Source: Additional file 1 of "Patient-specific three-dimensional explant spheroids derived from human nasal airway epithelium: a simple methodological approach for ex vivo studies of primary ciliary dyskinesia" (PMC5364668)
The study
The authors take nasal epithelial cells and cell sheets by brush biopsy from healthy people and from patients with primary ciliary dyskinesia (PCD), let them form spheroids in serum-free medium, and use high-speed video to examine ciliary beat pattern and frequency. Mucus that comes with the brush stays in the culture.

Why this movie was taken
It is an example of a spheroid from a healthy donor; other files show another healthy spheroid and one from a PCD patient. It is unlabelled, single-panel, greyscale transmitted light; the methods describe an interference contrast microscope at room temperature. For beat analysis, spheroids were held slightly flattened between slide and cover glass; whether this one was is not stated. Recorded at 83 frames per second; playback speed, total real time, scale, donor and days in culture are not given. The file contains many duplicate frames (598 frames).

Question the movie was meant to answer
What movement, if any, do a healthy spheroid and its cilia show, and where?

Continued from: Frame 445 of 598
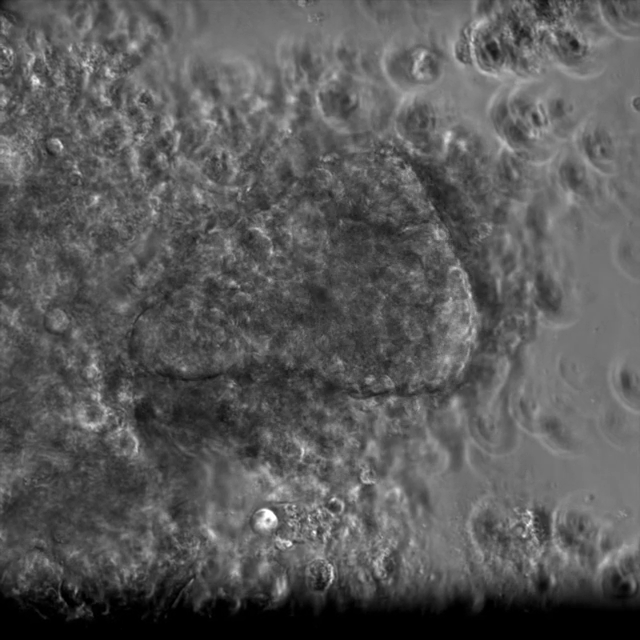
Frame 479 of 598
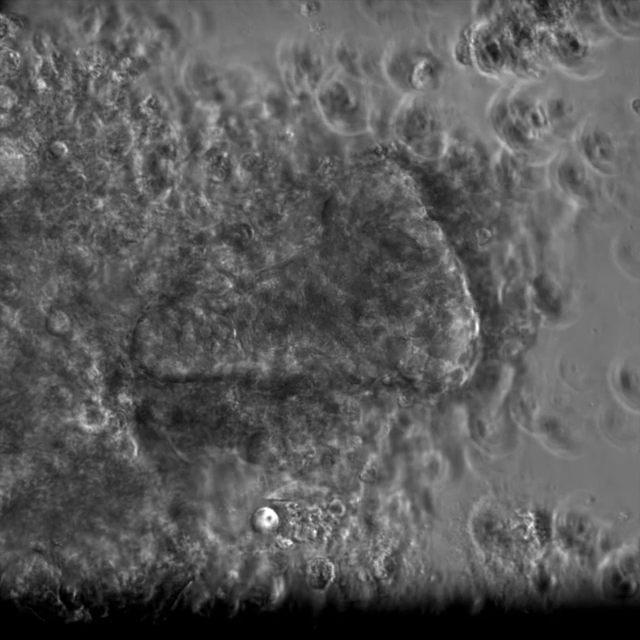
The spheroid keeps rolling, and the section now in focus is more triangular. Its underside flattens into one nearly straight, shadowed border as the curved lower edge of the broad end draws inward and loses its crisp outline. These changes build steadily over about 0.4 s, if exposures are consecutive, which again favours a turning, cohesive epithelium over contraction.

Within the upper broad half, a step between paler and darker tissue gradually sharpens, and a faint line then extends from it toward the narrow half. This could be another fold or overlapping lobes, so the epithelium looks irregular in more than one place. At the broad end's lower corner, small rounded outlines come into focus inside a thin, bright rim, probably individual epithelial cells bordering the outer surface.

The bright rounded cell below nearly stops, but the crowded mass beyond the narrow end and a loose cell above both shift toward the spheroid, and cells beside the broad end slide toward its underside. The surroundings therefore move together on the upper side while those below pause. At room temperature this interval should span several ciliary beats, but none is resolved along the rim; outward-facing cilia remain the inferred motor.

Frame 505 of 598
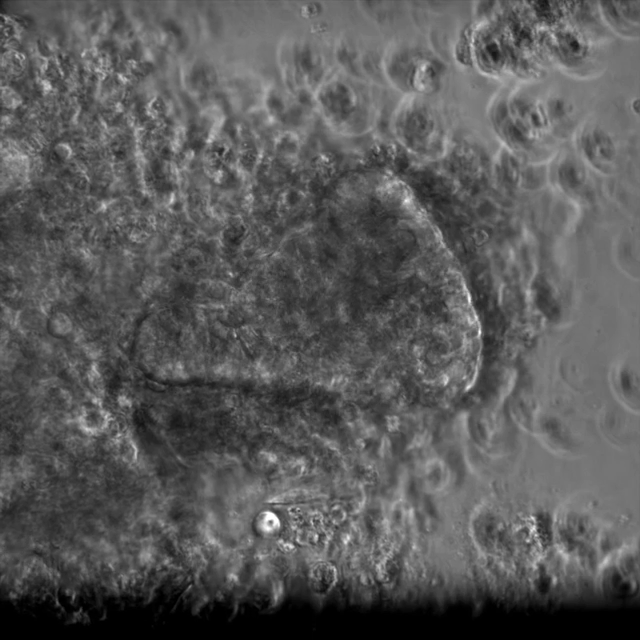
The spheroid keeps rolling, and the focal plane now cuts more squarely through the epithelium along its upper flank. There the bright, streaked rim gradually extends and thickens from the broad end toward the shoulder, strengthening the reading of tall cells side by side in one continuous layer. The broad end's lower border meanwhile dissolves with its small rounded outlines, and the step I read as a possible fold fades. Opposite edges changing together over about 0.3 s, if exposures are consecutive, fit turning better than remodelling.

The bright rounded cell below creeps away again, a clump farther out beside it follows about as far, and cells above and beyond the narrow end shift the same way, while clumps near the open medium hold still. That restores shared sway as the simplest reading over convergence. The bright cell's reversals have come some 1.6 to 2 s apart, far slower than one expected beat, so they probably reflect rolling or flow moving soft mucus, not single strokes. No cilium is resolved.

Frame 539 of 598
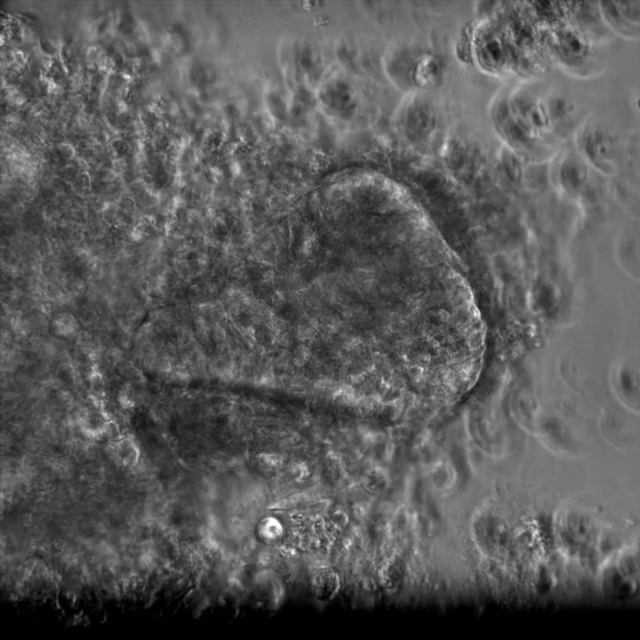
The spheroid keeps rolling, and the focal plane now passes through a section whose outline is almost closed. On the side facing the cell mass, a thin border appears first around the shoulder, then lengthens toward the narrow half, while the shadowed underside border extends toward the broad end. The broad end's lower corner, which had been drawing in, fills outward again. Because different internal texture arrives with it, another bulge rotating into view fits better than relaxation after a squeeze.

Within the broad end, a mosaic of small rounded outlines gradually sharpens as the streaked rim along the upper flank weakens. This is probably the epithelium cut obliquely, so that tall cells are seen nearer end-on, though granules or trapped cells could look similar. A thin line beside that flank could be another overlapping border; it is not evidence of cilia.

The bright rounded cell below drifts farther away, followed by the clump beyond it, while a loose cell above now moves the other way, also away from the spheroid. Neighbours yielding on both sides would fit a bulge pressing outward as it turns. Clumps near the open medium hold still. This takes about 0.4 s if exposures are consecutive, and no ciliary beat is resolved.

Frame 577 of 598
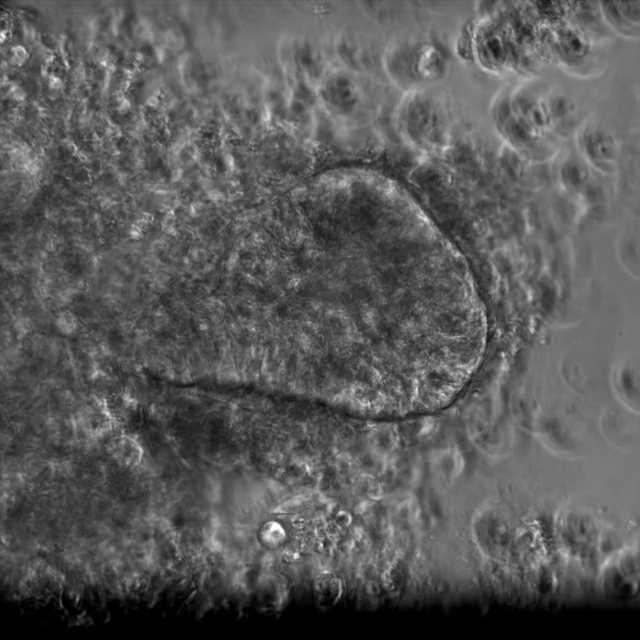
The spheroid keeps rolling, and the focal plane now cuts its broad end nearly square to the surface. The lower corner fills outward first, joining the underside and broad end in one smooth border; then the mosaic of small outlines gives way to streaks running inward from it. This sequence supports reading the mosaic as tall cells cut obliquely. Similar streaks emerge along the narrow half's underside, so the columnar layer probably continues there.

Meanwhile the narrow tip and the border facing the cell mass fade, again suggesting some tilt. Most of the corner's change comes in the first half of about 0.46 s, if exposures are consecutive, with slower change afterwards; uneven shape could cause this without the roll slowing.

A thin dark band now follows the outer border. A ciliary or mucus layer could lie there, but edge contrast would look similar, and no shafts or beats are resolved. The bright rounded cell below and a loose cell above both drift farther from the spheroid, on opposite sides, while clumps near the open medium barely move.

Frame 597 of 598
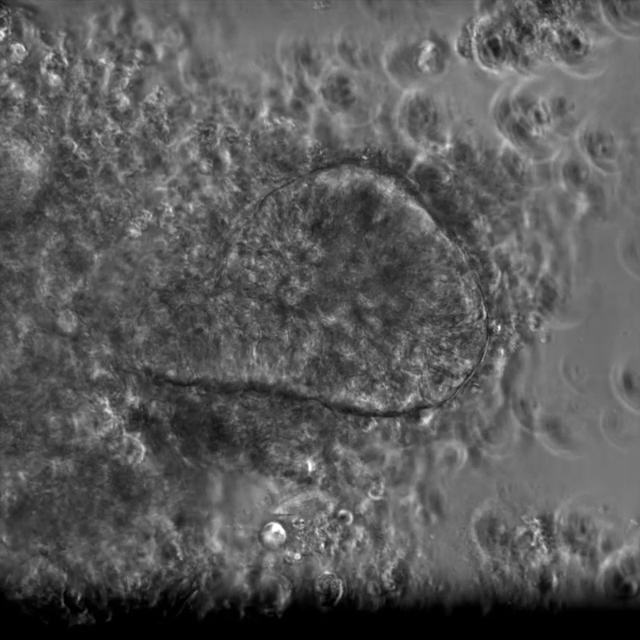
The spheroid is still rolling as the recording ends, and its broad end passes through focus while the outline changes little. Over about 0.24 s, if exposures are consecutive, the border facing the cell mass sharpens and lengthens toward the narrow half, while the lower corner draws slightly inward and its underside becomes wavy. Inside that corner a curved line emerges and persists, probably a cell border or shallow crease among the columnar cells.

The dark band around the broad end thins to a fine line, so edge contrast explains it better than the ciliary or mucus layer I suggested. A fleck just outside the rim brightens almost in place, and the bright rounded cell below barely moves, giving no clear sign of transport.

Overall, the movie shows a cohesive epithelium turning persistently one way, its broad half carrying tissue from the underside toward the upper flank, with sway of the material around it. Outward-facing, dynein-driven cilia are the likeliest motor, but no individual cilium or beat was resolved, so neither beat pattern nor frequency can be judged.

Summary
Human nasal epithelial cells from a brushing form a cohesive, uneven body in a crowded pocket of loose cells and probable mucus. In healthy airway epithelium, dynein-driven cilia push fluid and mucus; if they face outward, that thrust can move a free spheroid [PMC9089294]. All 598 exposures differ, so at 83 per second, if consecutive, the movie lasts about 7.2 s.

Throughout, the spheroid rolls one way, mainly about its long axis with some tilt. Tissue in focus in the broad half slides from the underside to the upper flank, by roughly an eighth of that half's width each second, while the narrow half hardly slides. By frame 223 (about 2.7 s) its oval section has become a wedge with an inward-streaked rim, probably columnar cells side by side. A folded lip and cleft are in focus near frames 305–311 (about 3.7 s) and leave by 349–391. A triangular section follows (445–479, about 5.4–5.8 s), and a rounded broad end returns by 597. Loose cells, and more weakly the mass around them, sway back and forth, while clumps near the open medium stay almost still. The stillness at 307–311 only reflects a very short interval.

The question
The movie answers this partly. It clearly shows whole-body movement: the spheroid stays in its pocket and rolls. Frames 1, 223, 311, 445 and 597 show successive sections, and 305–391 show the fold in focus and then leaving, which squeezing alone would not easily explain. Nearby material also moves, seen best in the bright rounded cell below the spheroid.

Ciliary movement is not answered. No individual cilium, beat cycle or beating region was resolved, so neither beat pattern nor frequency can be judged. The study's two companion spheroids, one healthy and one from a PCD patient, do show cilia projecting outward, which makes outward-facing cilia the likeliest motor here. The companion healthy spheroid flickers at its ciliated rim yet does not turn, so beating alone need not cause rolling; freedom to move and an uneven or coordinated thrust may matter. Passing flow or a push from neighbouring ciliated tissue is not excluded.

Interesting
1. The bright rounded cell below sits closest to the spheroid near frames 171 and 470 and farthest near 307, when the underside bulges deeply, so one sway lasts about 3.6 s. The uneven body may push soft mucus like a cam. Confidence is moderate in the rhythm, low to moderate in the cause, since other cells keep slightly different time. Track rim and cell together, then repeat after removing mucus or arresting cilia.

2. The broad half and the loose cells touching it tremble faintly along the rolling direction, mostly near 17–20 Hz, much more weakly in distant clumps. Ciliary thrust could do this, but the whole field also vibrates at nearby rates, and fresh nasal cilia at room temperature average about 12 Hz (18 Hz after 72 h) [PMC8305583]. Confidence in the tremble is moderate, in a ciliary cause low. Test with a vibration-isolated stage and higher-magnification video.

3. The spheroid carries a deep fold, and its dark core shows texture. A curled, resealed sheet could enclose apical surface and cilia, reducing the outward thrust; overlapping lobes could look similar. Confidence in the fold is moderate, in hidden cilia low. Test by three-dimensional imaging with acetylated tubulin, junction and nuclear labels.

4. A loose cell above the spheroid drifts steadily sideways toward the open medium from frame 1 to 597 while also bobbing toward and away from the spheroid; the large clump beside it moves far less. Flow, mucus tugging or its own cilia could carry it. Confidence in the displacement is high, in the cause low. Test with tracer beads.

